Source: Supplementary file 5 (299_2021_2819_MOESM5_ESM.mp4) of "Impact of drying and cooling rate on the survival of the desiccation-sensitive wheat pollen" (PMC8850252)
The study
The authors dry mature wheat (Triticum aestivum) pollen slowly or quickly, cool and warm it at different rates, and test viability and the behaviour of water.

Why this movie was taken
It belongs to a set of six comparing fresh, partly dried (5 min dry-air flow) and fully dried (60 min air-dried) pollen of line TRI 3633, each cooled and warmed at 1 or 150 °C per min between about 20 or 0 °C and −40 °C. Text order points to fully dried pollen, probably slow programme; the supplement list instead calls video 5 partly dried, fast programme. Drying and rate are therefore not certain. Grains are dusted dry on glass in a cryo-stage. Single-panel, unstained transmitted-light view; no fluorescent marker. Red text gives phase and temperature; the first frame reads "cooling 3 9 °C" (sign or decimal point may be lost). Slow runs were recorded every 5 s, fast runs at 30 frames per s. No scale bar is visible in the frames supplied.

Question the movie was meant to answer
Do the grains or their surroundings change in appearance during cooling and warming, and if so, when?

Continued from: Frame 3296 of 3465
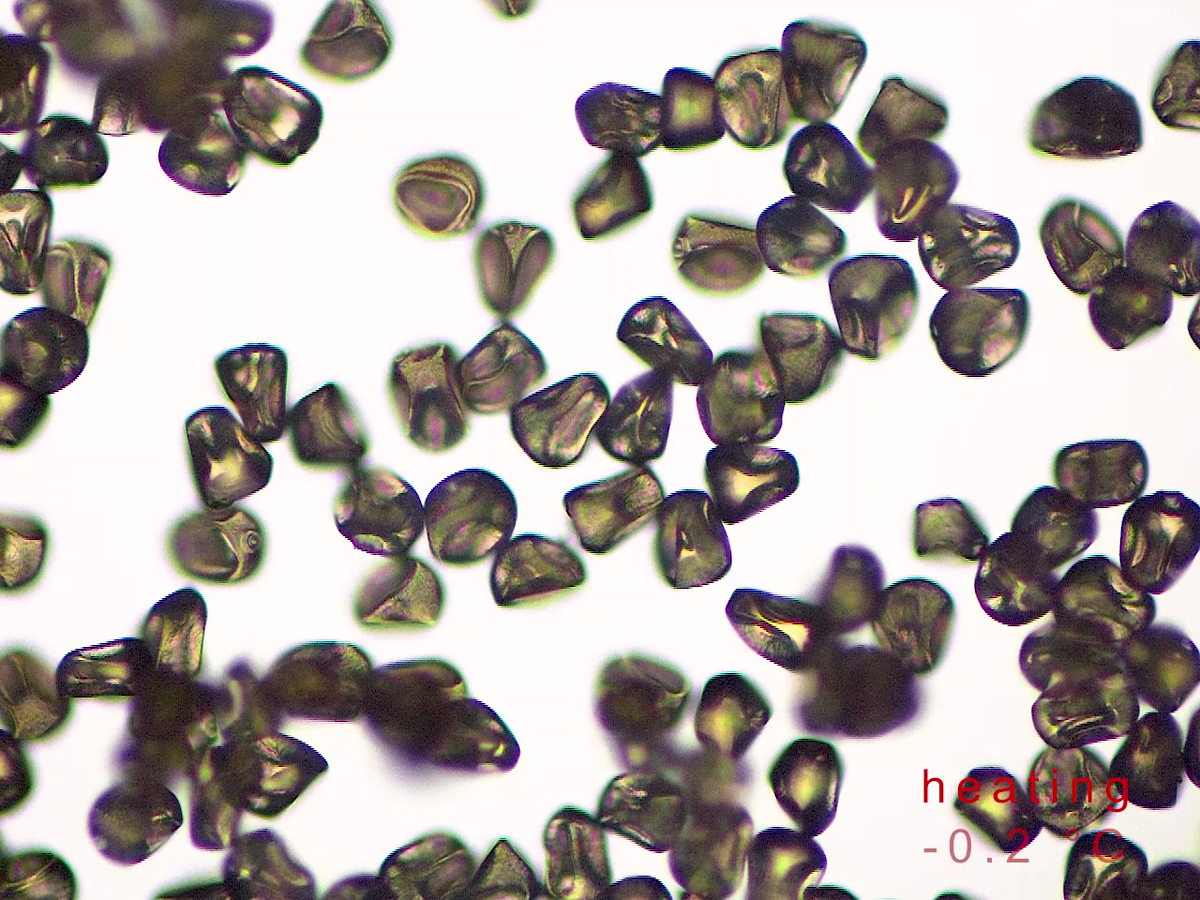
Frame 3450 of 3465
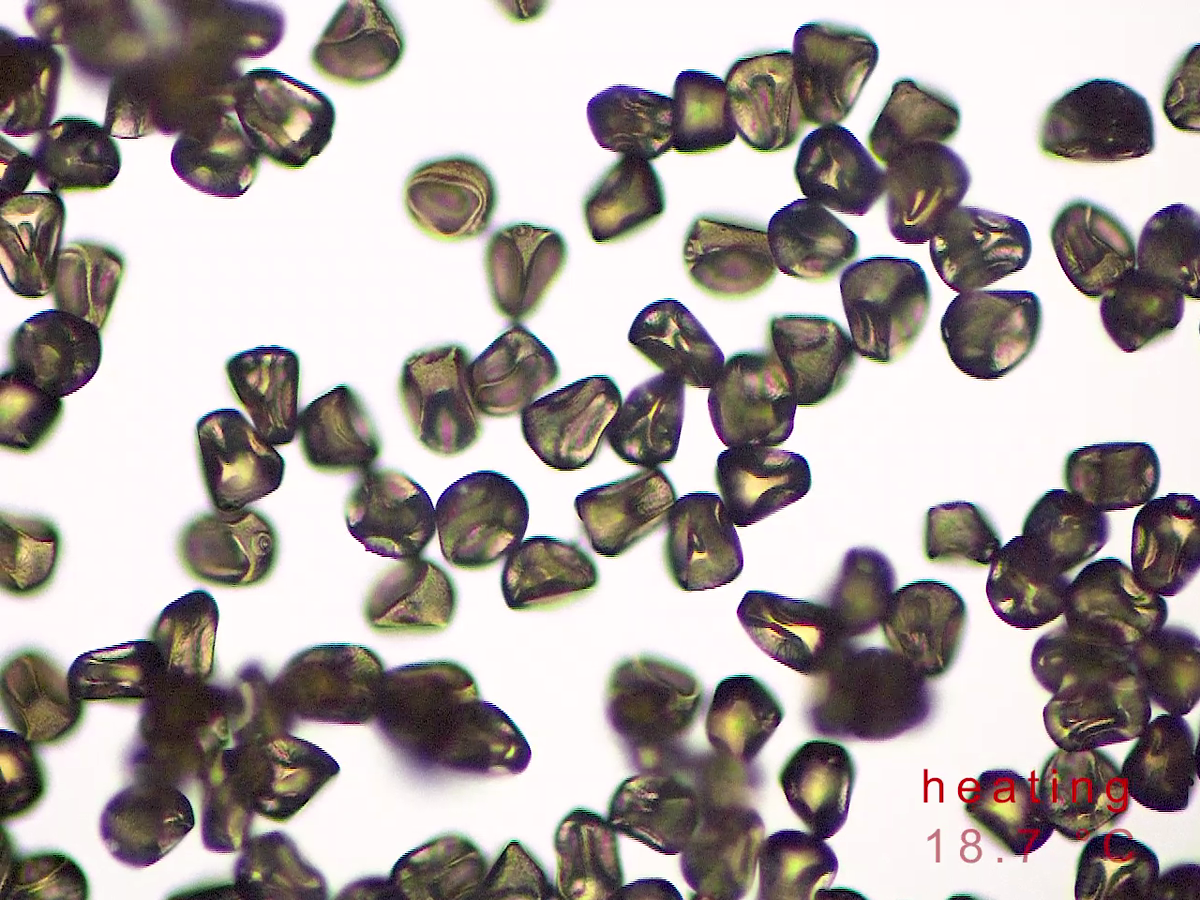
The pollen grains pass the melting point of pure ice and reach 18.7 °C without any visible response, which completes the melting test. Any ice still present, even almost pure, should have melted early in this interval, yet no cell clears and no meltwater gathers between touching grains. The folds and facets persist while the whole field shifts together, so the walls neither unfold nor shrink further. In the companion slow runs, frozen grains clear and crumple as they thaw; here the collapse was complete beforehand. Cooling to −40 °C and rewarming have thus left the grains much as they began, most simply because drying had already removed most freezable water.

No contents visibly spill from the pores either, but a grain this dry might not leak even if its membranes were damaged. Warmth alone cannot restore turgor; water must re-enter, so survival remains open.

The label now climbs about four times faster per frame than during the preceding warming, as it also fell faster per frame at the start, between 18 and 5 °C. The slow, steady ramp thus applies to the cold range, and times cannot be read from frame counts in this warm stretch.

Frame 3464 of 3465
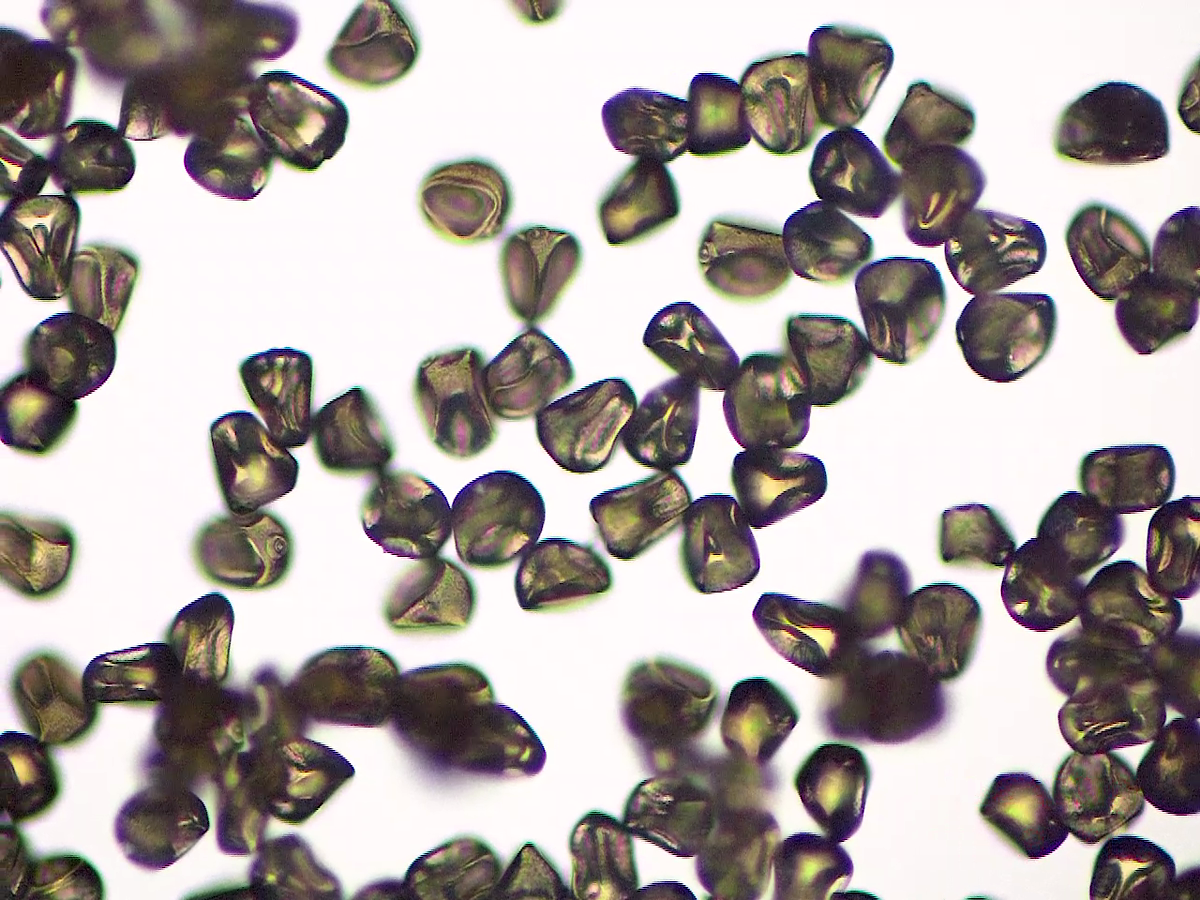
The pollen grains finish the warm-up in the collapsed state in which they entered the run. The label climbs to 19.5 °C and then disappears, and every cell keeps its folds and internal brightness while the whole field shifts together. The surroundings do not visibly change either: no condensation or meltwater collects around the grains, so they have no evident liquid to draw in through their pores.

The answer to the movie's question is therefore no visible change during cooling, holding or warming. The deformation was already present before cooling, so drying, not freezing, shaped these cells. That suggests a likely trade-off: removing freezable water probably spared them large ice crystals, but in wheat pollen the water loss can itself destabilise membranes and proteins. If these grains failed to germinate later, drying injury would be a stronger suspect than ice. Only rehydration could show whether they can rebuild turgor and grow a tube.

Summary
Each wheat pollen grain is a living gametophyte whose flexible wall follows its water content. When the cell loses water, the wall buckles. The title card names naturally dried pollen at 1 °C per min, so this is the fully dried, slow run. The grains were already dimpled and faceted at 18 °C, before the first described frame (3.9 °C, frame 454), so drying came before the cold. They cooled past 0 °C to −8.1 °C (839), −19.9 °C (1217) and −38.1 °C (1798), then were held at −40.0 °C (1861–1882). They warmed to −22.1 °C (2540), −0.2 °C (3296) and 19.5 °C just before the end. No cell visibly froze, burst or regained turgor.

The simplest explanation is that little freezable water remained, the rest being bound to starch, proteins and sugars or held in viscous, perhaps glassy cytoplasm. That state is inferred, but calorimetry elsewhere found no freezing in wheat pollen below about 0.28 g water per g dry weight (cited in PMC11174463).

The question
Neither the grains nor their surroundings show an ice-like change on cooling (839–1798), holding (1861–1882) or warming (2183–3464). None of 43 grains followed shows a lasting darkening, and there is no clearing, frost or meltwater. The companion slow runs show what freezing would look like: most fresh grains and several dried for 5 min darken one by one between about −31 and −35 °C, darken further on early warming, then clear and crumple as they thaw. Staying clear down to −30 °C therefore proved little, because wetter grains supercool that far too; the evidence comes from the colder stretch and the warming.

I should qualify my earlier statements that the folds are unchanged. The ridges and apparent size of many grains alter gradually during cooling. Most of this is focus: high grains sharpen as low ones blur, the outlines jump slightly when the field is refocused (2183–2190), and at the end the grains look more like they did near −20 °C than at −40 °C. Slight further drying early in cooling cannot be excluded. Small or fine ice could be missed in grains this dark, and survival is not shown.

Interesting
1. The altered ridges move only part of the way back by the end (454, 1217, 3464). Focus explains the part that returns; the rest could be incomplete refocusing or a little water lost in the first 20 min. Confidence in real drying is low. Focus stacks of single grains, with an uncooled control in the same gas flow, would test it.

2. In the companion run of pollen dried for 5 min, collapsed grains never darken and some rounded neighbours also stay clear while others freeze. Freezing thus seems to depend on each grain's own water or state, and in the present batch nearly every grain looks like the collapsed, unfrozen kind. I am confident of the pattern but not of its cause, since few grains are in view. Measuring single-grain volume before cooling and germination afterwards would link water content, ice and survival.

3. Some grains stay rounded while neighbours are sharply faceted, and one shows a pore-like ring near its edge (1217, 3464). Wheat pollen has one pore and no furrow to guide folding, so local wall stiffness or unequal water loss may set the shape. I am confident of the variation, though viewing angle adds to it, and unsure of the cause. Drying single grains while imaging in 3D, then rehydrating them, would test it.

